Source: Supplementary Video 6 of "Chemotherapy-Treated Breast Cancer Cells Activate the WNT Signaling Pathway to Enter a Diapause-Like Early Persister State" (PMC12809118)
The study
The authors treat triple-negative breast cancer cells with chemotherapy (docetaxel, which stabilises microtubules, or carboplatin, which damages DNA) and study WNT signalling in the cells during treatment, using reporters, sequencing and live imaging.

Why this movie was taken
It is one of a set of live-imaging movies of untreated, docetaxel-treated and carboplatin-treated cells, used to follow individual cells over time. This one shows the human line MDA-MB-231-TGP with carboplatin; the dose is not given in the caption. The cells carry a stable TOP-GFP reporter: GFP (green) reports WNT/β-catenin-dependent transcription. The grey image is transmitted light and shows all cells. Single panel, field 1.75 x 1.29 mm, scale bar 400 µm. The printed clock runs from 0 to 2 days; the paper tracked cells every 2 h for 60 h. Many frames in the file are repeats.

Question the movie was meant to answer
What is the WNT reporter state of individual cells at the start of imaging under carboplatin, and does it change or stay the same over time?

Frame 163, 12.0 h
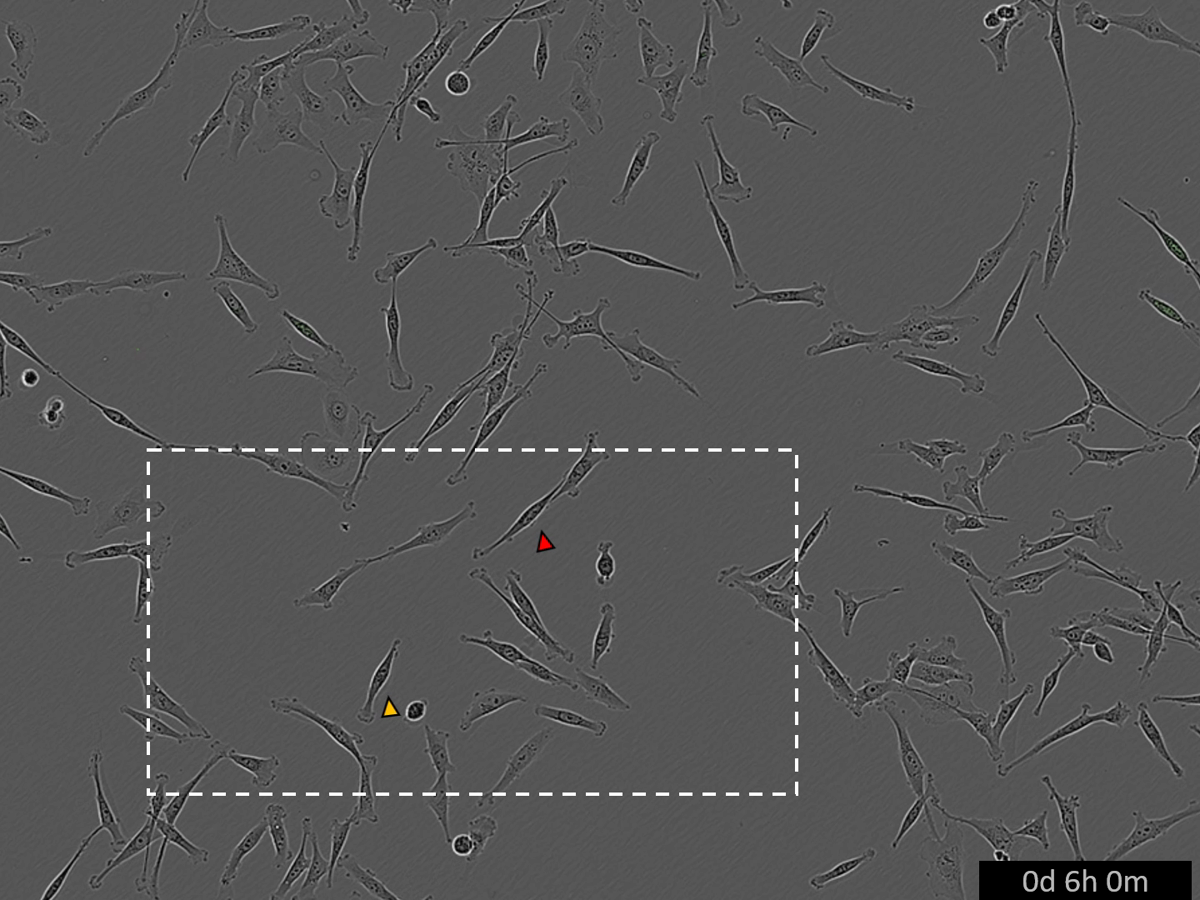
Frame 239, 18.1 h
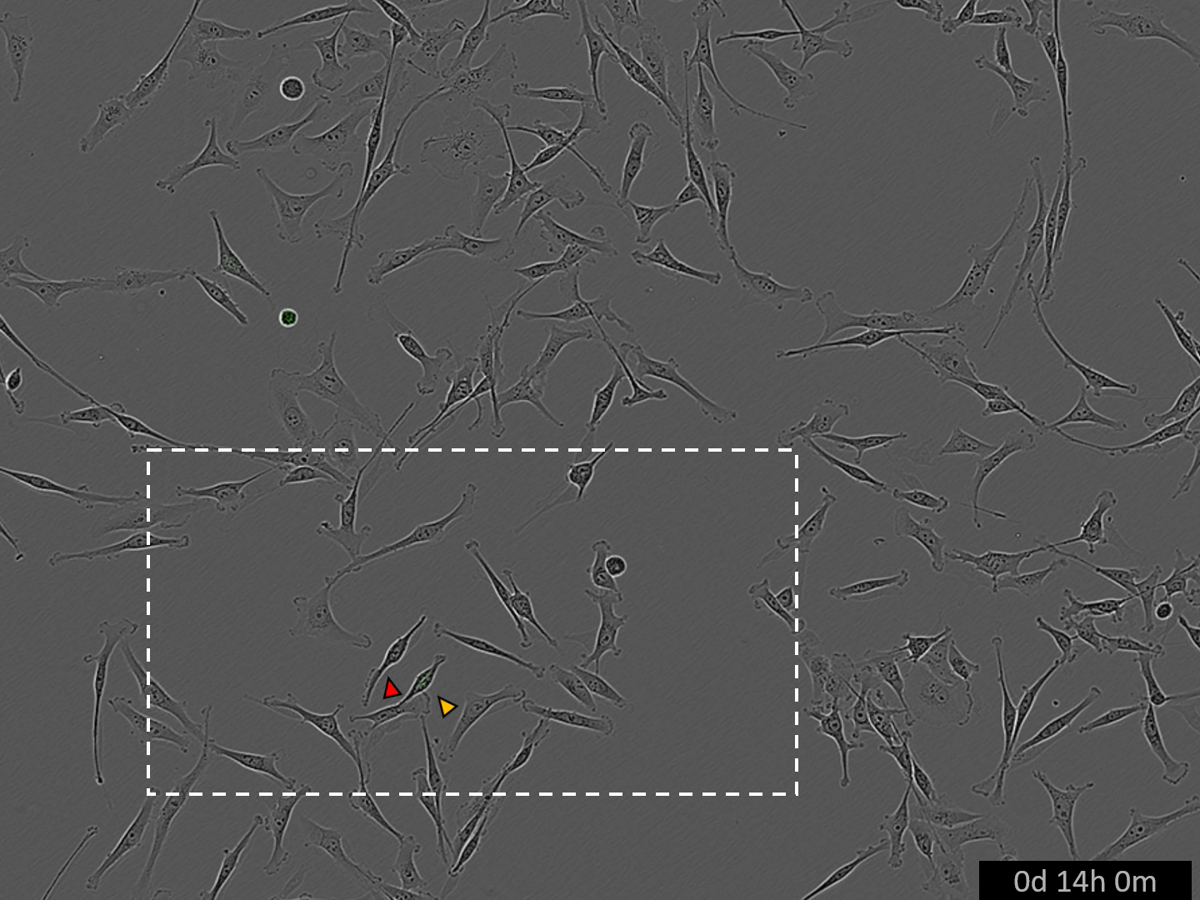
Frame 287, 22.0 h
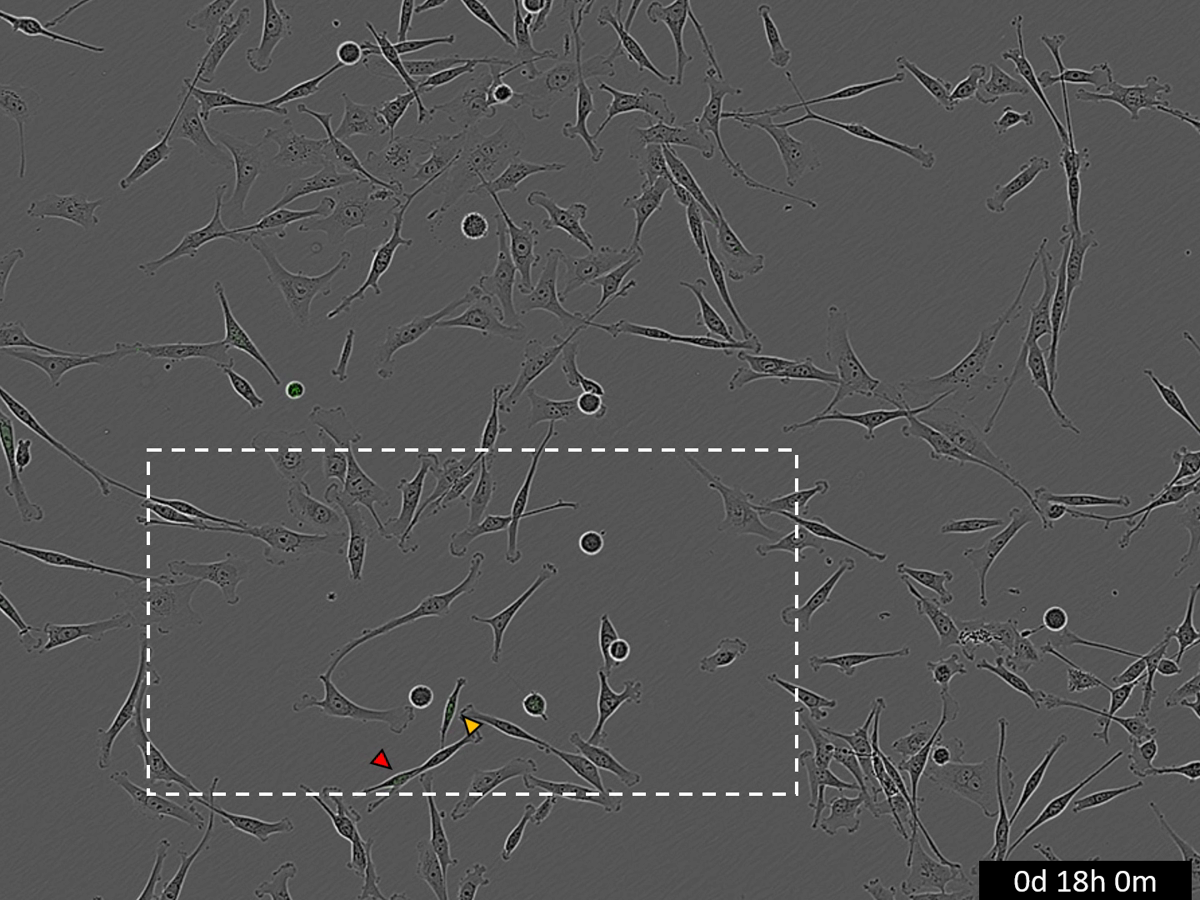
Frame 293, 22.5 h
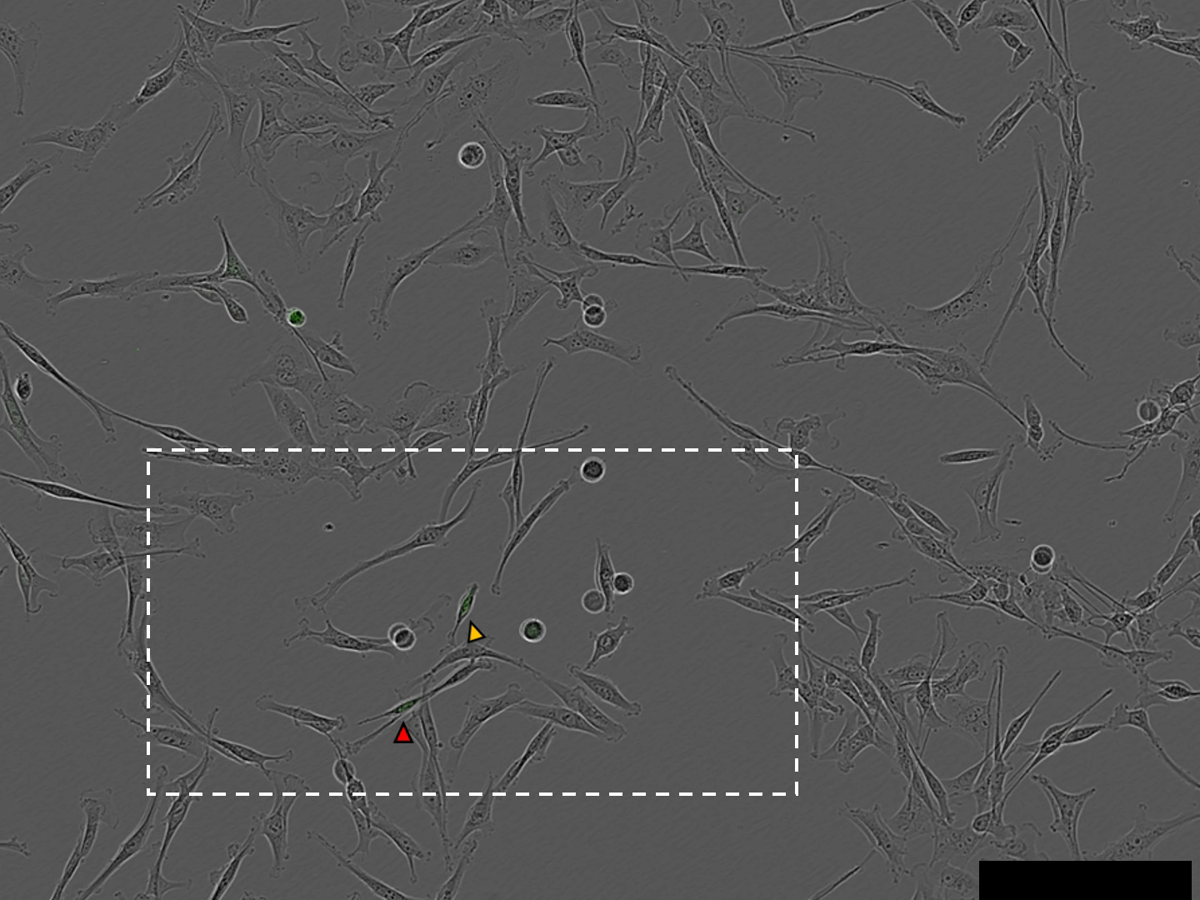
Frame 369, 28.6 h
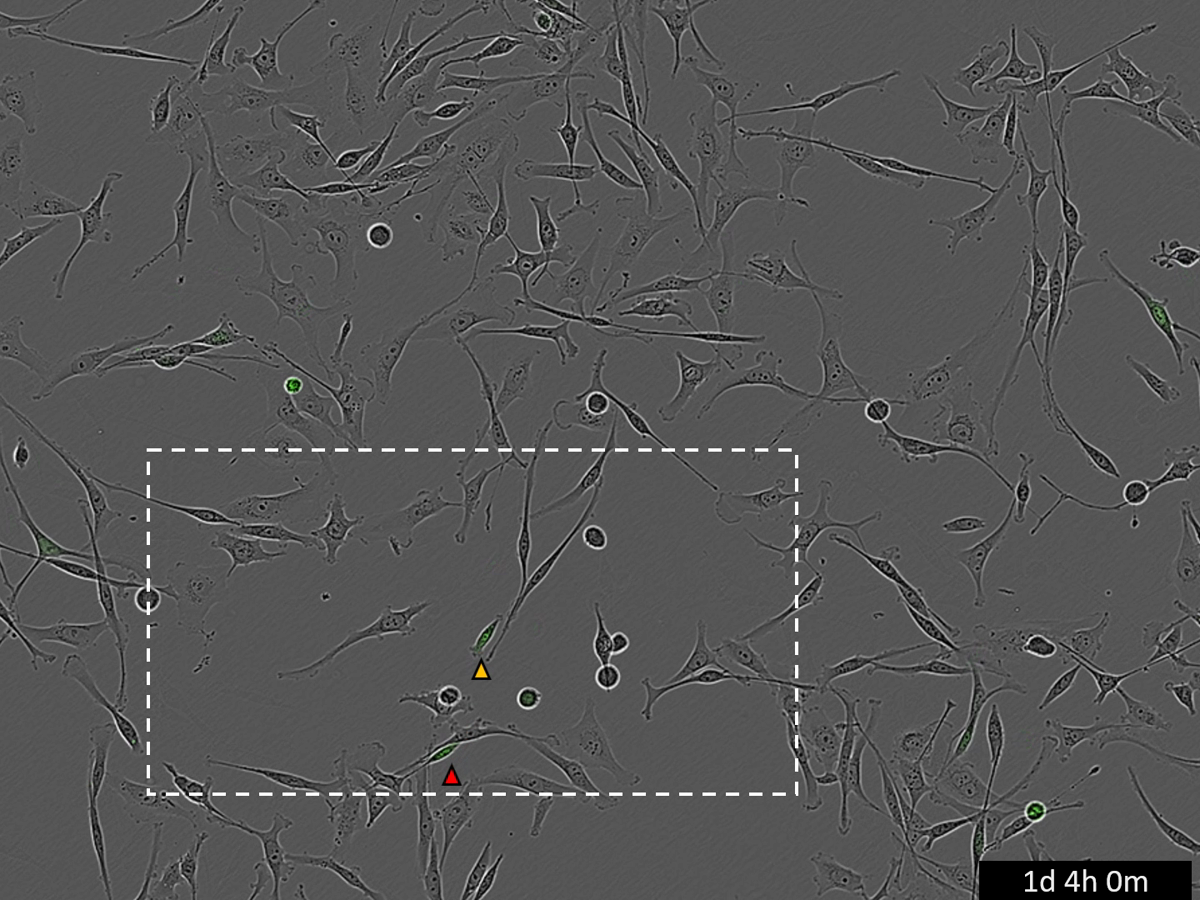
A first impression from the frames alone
Reporter gain repeatedly falls close to cell rounding, hinting at a link with G2/M delay. Seen: one cell gains GFP while already round (8-10 h). Another shows faint GFP and rounds by 18 h. The lower-right cell brightens while spread at 22-24 h and rounds by 26 h. The triangular cell gains GFP, then rounds by about 34 h. Known: WNT co-receptor LRP6 is primed by a mitotic cyclin Y/CDK14 kinase, so WNT competence can peak in G2/M; carboplatin delays cells in S/G2. Inference: drug-held cells may spend longer in a WNT-competent window. The counterexample is cells that gain GFP and stay spread, so the link is a hypothesis.

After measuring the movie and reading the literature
Few cells gain WNT reporter close to rounding
In this carboplatin movie about 4 or 5 of 22 cells that turned on a WNT reporter were round at that time or within 4 hours, a weak excess over chance that the movie cannot tie to the cell-division cycle because nothing in it marks cell-cycle phase.

The test that would decide this claim, aligning reporter onset with cell-cycle phase, cannot be run: the movie has no cell-cycle marker and a 2 h step. What can be tested is whether onset falls near rounding.

I used only true time points, corrected stage jumps and measured each named cell. Three of the four listed cells hold up. The round neighbour of the yellow-marked cell is round at 6-10 h, nearly dark at 8 h (54) and green at 10 h (927); by 12 h a green spreading cell is in its place, and two are present at 16 h. The second cell is dark while rounding at 16 h and green when round at 18 h. The lower-right cell is faint at 22 h and round at 26 h. The triangular cell fails: green by 14 h, round at about 32 h. The original sphere was already green as a spindle at 2 h.

Across the field, about 4 of 22 onsets, or 5 of 22 with one unclear case, are round at onset or within 4 h, against 5.8% for reporter-negative cells. That is a nominal excess (P = 0.035 or 0.007), lost if the base rate is doubled (0.25 or 0.10). The base rate is probably too low and scoring was not blinded. In the same window the docetaxel field gives 13 of 72, which speaks for some link with rounding; the second carboplatin movie gives 2 of 32 and untreated cells 0 of 13, too few to be decisive. At 30 h, 3 of 13 positive objects are round, more than among negative cells. So an association with rounding is unresolved rather than excluded.

The proposed cause is not supported. Three positive spheres stay round for 12 h or longer without visible division, which fits arrest or death at least as well as mitosis. Rounding raises brightness per pixel, GFP lags transcription, and G2 cells are not round. The paper reports WNT-high cells as low in G2M and E2F signatures. Cyclin Y priming of LRP6 in mitosis is published in mammary progenitors, so the mechanism is known but untested here.

A side point, inferred at about 80%: the yellow arrow at 0-10 h marks a dark spindle that carries the red arrow at 12 h, and the green cell at 12 h is most simply the former round neighbour. Both were dark early, so this would not change the "newly activated" class.

Fig. 4 and Supplementary Fig. S5 do not relate onset to rounding.

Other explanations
1. Display effect: a faint cell thickens as it rounds and crosses the display floor; contributes with about 50% probability (not exclusive). For: second positive cell, nothing at 16 h and 1252 over 127 px at 18 h. Against as the whole story: the round neighbour was round and almost dark at 6-8 h, and signal keeps rising in the original sphere (3188 at 10 h to 12460 at 42 h).
2. Prolonged S/G2/M makes cells WNT-competent (first reader): about 12%. For: mitotic LRP6 priming is published; round neighbour; 13 of 72 in docetaxel, 0 of 13 untreated. Against: 2 of 32 in carboplatin movie 5; the paper's negative G2M association of WNT-high cells. Roundness does not mark G2, and GFP lags transcription by hours (established knowledge).
3. Shared stress: damaged cells both raise the reporter and round or die. About 20%. For: round state enriched among positives, persistent spheres. Against: the paper reports lower Annexin V in WNT-high cells. No death marker here.
4. Autofluorescence of dead cells: about 3%. Most round cells are not green and spread cells carry signal.

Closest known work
Nearest opened: PMC4874687 (passages): Cyclin Y and Cyclin Y-like 1 raise LRP6 phosphorylation and Wnt signalling in mitosis in mammary stem/progenitor cells. Same mechanism as proposed; no drug, no live reporter onset. 
Source PMC12809118 (passages): same cells and reporter; WNT-high cells low in G2M/E2F signatures; onset not aligned with rounding. 
Abstracts only: PMC5104517 (strain raises beta-catenin transcription and S/G2 accumulation in MDCK cells), PMC7505655 (Wnt supports Chk1-dependent G2 arrest in Drosophila), PMC7646826 (cisplatin stimulates Wnt/beta-catenin), PMC7723298 (beta-catenin-independent Wnt signalling in mitosis). 
Left as new: only the description that 4-5 of 22 onsets in one carboplatin field lie near rounding, with an unproven excess. Five searches of titles and abstracts.

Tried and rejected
Tests that the claim needs and that could not be run: alignment of onset to S/G2/M (no FUCCI or PCNA marker), CDK1/WEE1/ATR inhibition, a death marker, intervals below 2 h. Not done: chance level and hand-checked tracks in the other five movies, total cell counts there, blinded scoring in the main movie.
Corrected on checking: my first report compared docetaxel only at onset (4 of 72); in the same 0-4 h window it is 13 of 72, which weakens my case, and I had left out the 5 of 22 result (P = 0.007). The label "not real" was too strong and is withdrawn.
Methods problems: one joint run gave no output and was redone. Automatic tracks relink old cells. Ring tracking missed the round neighbour's dark-to-green change, so its zero count for that class is not used. The cell count (201-319) includes processes and overcounts, so the chance level is probably too low. Comparing hand-corrected onsets with a detector-only base rate also favours finding an excess. I first took the original sphere for the 8-10 h case; it was green as a spindle at 2 h.

